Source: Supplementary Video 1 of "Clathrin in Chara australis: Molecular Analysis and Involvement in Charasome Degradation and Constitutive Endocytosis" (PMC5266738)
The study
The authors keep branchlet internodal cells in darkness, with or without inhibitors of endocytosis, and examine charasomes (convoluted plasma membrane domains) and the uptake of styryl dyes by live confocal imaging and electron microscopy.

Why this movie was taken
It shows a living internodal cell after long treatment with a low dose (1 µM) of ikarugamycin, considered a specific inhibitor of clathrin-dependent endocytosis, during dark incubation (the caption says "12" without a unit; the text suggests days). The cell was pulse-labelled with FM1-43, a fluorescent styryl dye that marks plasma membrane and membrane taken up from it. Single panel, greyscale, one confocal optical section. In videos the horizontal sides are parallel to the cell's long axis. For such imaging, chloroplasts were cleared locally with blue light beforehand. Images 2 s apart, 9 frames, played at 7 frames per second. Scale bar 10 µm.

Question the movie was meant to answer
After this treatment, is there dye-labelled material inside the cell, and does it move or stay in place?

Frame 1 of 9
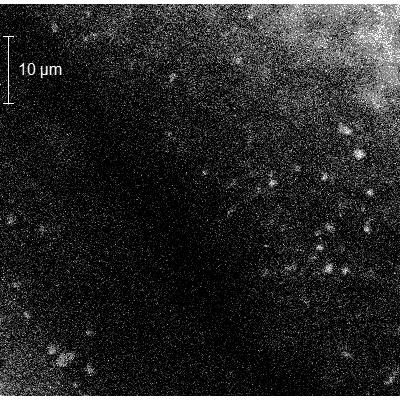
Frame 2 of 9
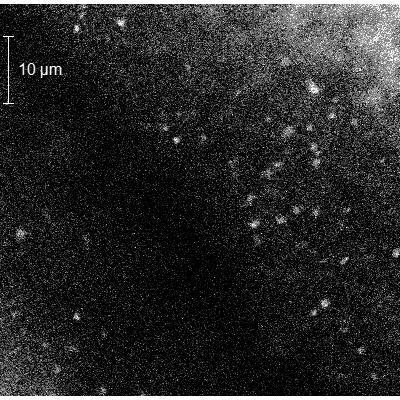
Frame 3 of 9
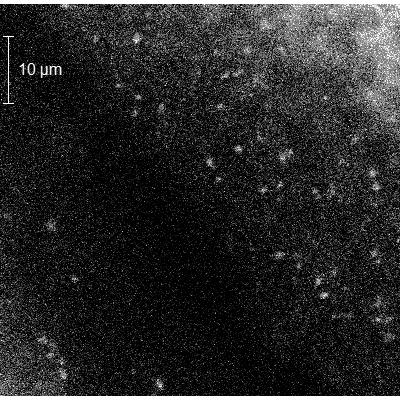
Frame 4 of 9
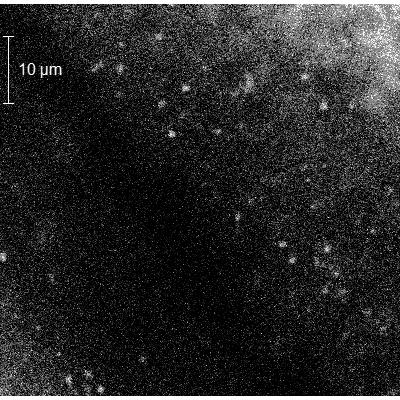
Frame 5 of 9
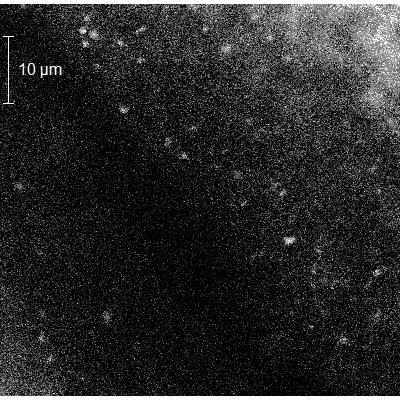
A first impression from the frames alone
After long 1 µM ikarugamycin in the dark, the cell still holds many FM1-43-labelled bodies, and they travel. Seen: 25 to 40 separate bodies, mostly about 1 µm, appear in each image. Almost all leave their sites every 2 s while the background glow stays put, and many share a shift of 11 to 13 µm. Known: charasomes are fixed in the plasma membrane, and FM1-43 normally needs membrane uptake to reach the endoplasm. Inference: some uptake persists after this treatment, and motor-driven transport of the labelled organelles is not abolished. Incomplete inhibition, a clathrin-independent route and slow dye entry by other means are not separated.

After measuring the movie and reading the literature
Alga still takes in membrane dye despite inhibitor
In one alga cell kept in the dark with a low dose of a clathrin blocker, many glowing dye-marked bodies still change place from image to image, which the authors already report as continued dye uptake and streaming.

The movie asks whether a Chara internodal cell kept in the dark with 1 µM ikarugamycin still carries FM1-43-labelled material, and whether it moves. Missing first: no undyed, cold or untreated movie exists, so dye uptake itself cannot be tested here. What can be seen comes from one cell.

In 9 of 9 frames there are 26-37 bright bodies, far above false hits on inverted images, about 0.9 µm wide in the image. In 8 of 8 intervals they leave their sites: 10 of 248 have a neighbour at the same place, the chance level. When five fixed spots were added by computer, the same test reported them, so fixed bodies would have been noticed. The background does not shift. Noise, drift and fixed charasomes are therefore excluded.

The claimed shared step of 11-13 µm is too strong. A step of 11.8 µm beats permutation (p = 0.0025; p up to 0.028 on repeat), but at the strictest detection threshold the leading step is 8.2 µm instead. Only 48 of 178 eligible bodies have a partner at 11.8 µm, 27% against 12% by chance. Binned by distance from the dark band, no group is significant. The streaming speed cannot be read from this movie. The authors chose intervals of 1.3-2.6 s so that images show non-overlapping endoplasm.

In the one other movie, after 150 µM for 30 min, bodies share a step of roughly 2-2.5 µm per 0.14 s, in 4 of 4 stretches tested; at about 2 s the step is lost there too.

The best explanation, inferred, is that endocytosis continues and the filled endosomes ride the cytoplasmic stream. The paper says so, citing this video: cells in up to 1 µM for 1-2 weeks 'still internalized styryl dyes' and low doses had 'no arresting effect'. Coated vesicles persist at low dose, and 100 µM reduces but does not stop uptake. The entry route is untested here; the authors discuss a residual or compensating route. The nearest other paper found cold prevents particulate staining and 100 µM ikarugamycin reduces it, with a fluid-phase marker.

Partial reduction is not excluded. My density, 0.010-0.015/µm2, is below the control and the 100 µM medians of Fig. 6A, but dye and imaging differ, so it decides nothing. The finding is real in its main part, cautious in its reading, and already the published reason for showing the movie. Nothing new remains.

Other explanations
1) Autofluorescent bodies (bleached chloroplast remnants, small plastids). For: no undyed movie; chlorophyll-bearing dots up to 2.4 µm occur in Chara. Against: detection at 505-550 or 560-615 nm lies below chlorophyll emission (established knowledge); the paper treats them as stained endosomes. About 0.06; untested.
2) Dye entry by leak, flipping or a damaged window. For: windows are made with strong light; dye flipping is a known concern (title cited). Against: discrete bodies, at least 1 day between irradiation and experiment. About 0.04; untested.
3) Endocytosis mainly by a clathrin-independent route, a sub-case of the best explanation. For: the paper does not exclude a residual route. Against: no additive effect of IKA and sterol agents, coated vesicles persist. About 0.1; untested.
4) Fixed charasomes. Against: 10 of 248 same-site matches, at chance, with injected fixed spots detected. Under 0.02.
5) Noise or stage drift. Excluded.

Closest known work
PMC5266738 (source, opened): same movie, same conclusion; nothing is left as new except my counts for one cell. PMC8211606 (opened, passages; nearest other paper): Chara australis, fluid-phase marker and FM4-64 in mobile endosomes, 100 µM IKA reduces labelled bodies, cold prevents particulate staining; differs in marker and short high dose. PMC4891338 (opened, passages): wortmannin up to 50 µM does not arrest FM/AM uptake in Chara; different inhibitor. PMC12086157 (opened, passages): endoplasmic flow up to 100 µm/s, window formation.

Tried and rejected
Noise, drift, saturation and same-site persistence were checked, the last with injected fixed spots. Shared step: tested by permutation, lag, distance from the dark band, and four detection thresholds; it is not stable at the strictest threshold, and neither a shear gradient nor opposite flow below the band was significant (lowest p 0.06 and 0.26). No persistent step was found at longer lags. 'Many share 11-13 µm' is rejected as overstated. Video 2 cross-correlation without mean subtraction was uninformative, repeated with it. In Video 2 at about 2 s lag the shared step is lost (0.51 against a random-pair 95% level of 0.71). Density comparison with Fig. 6A is reported but not used as evidence.

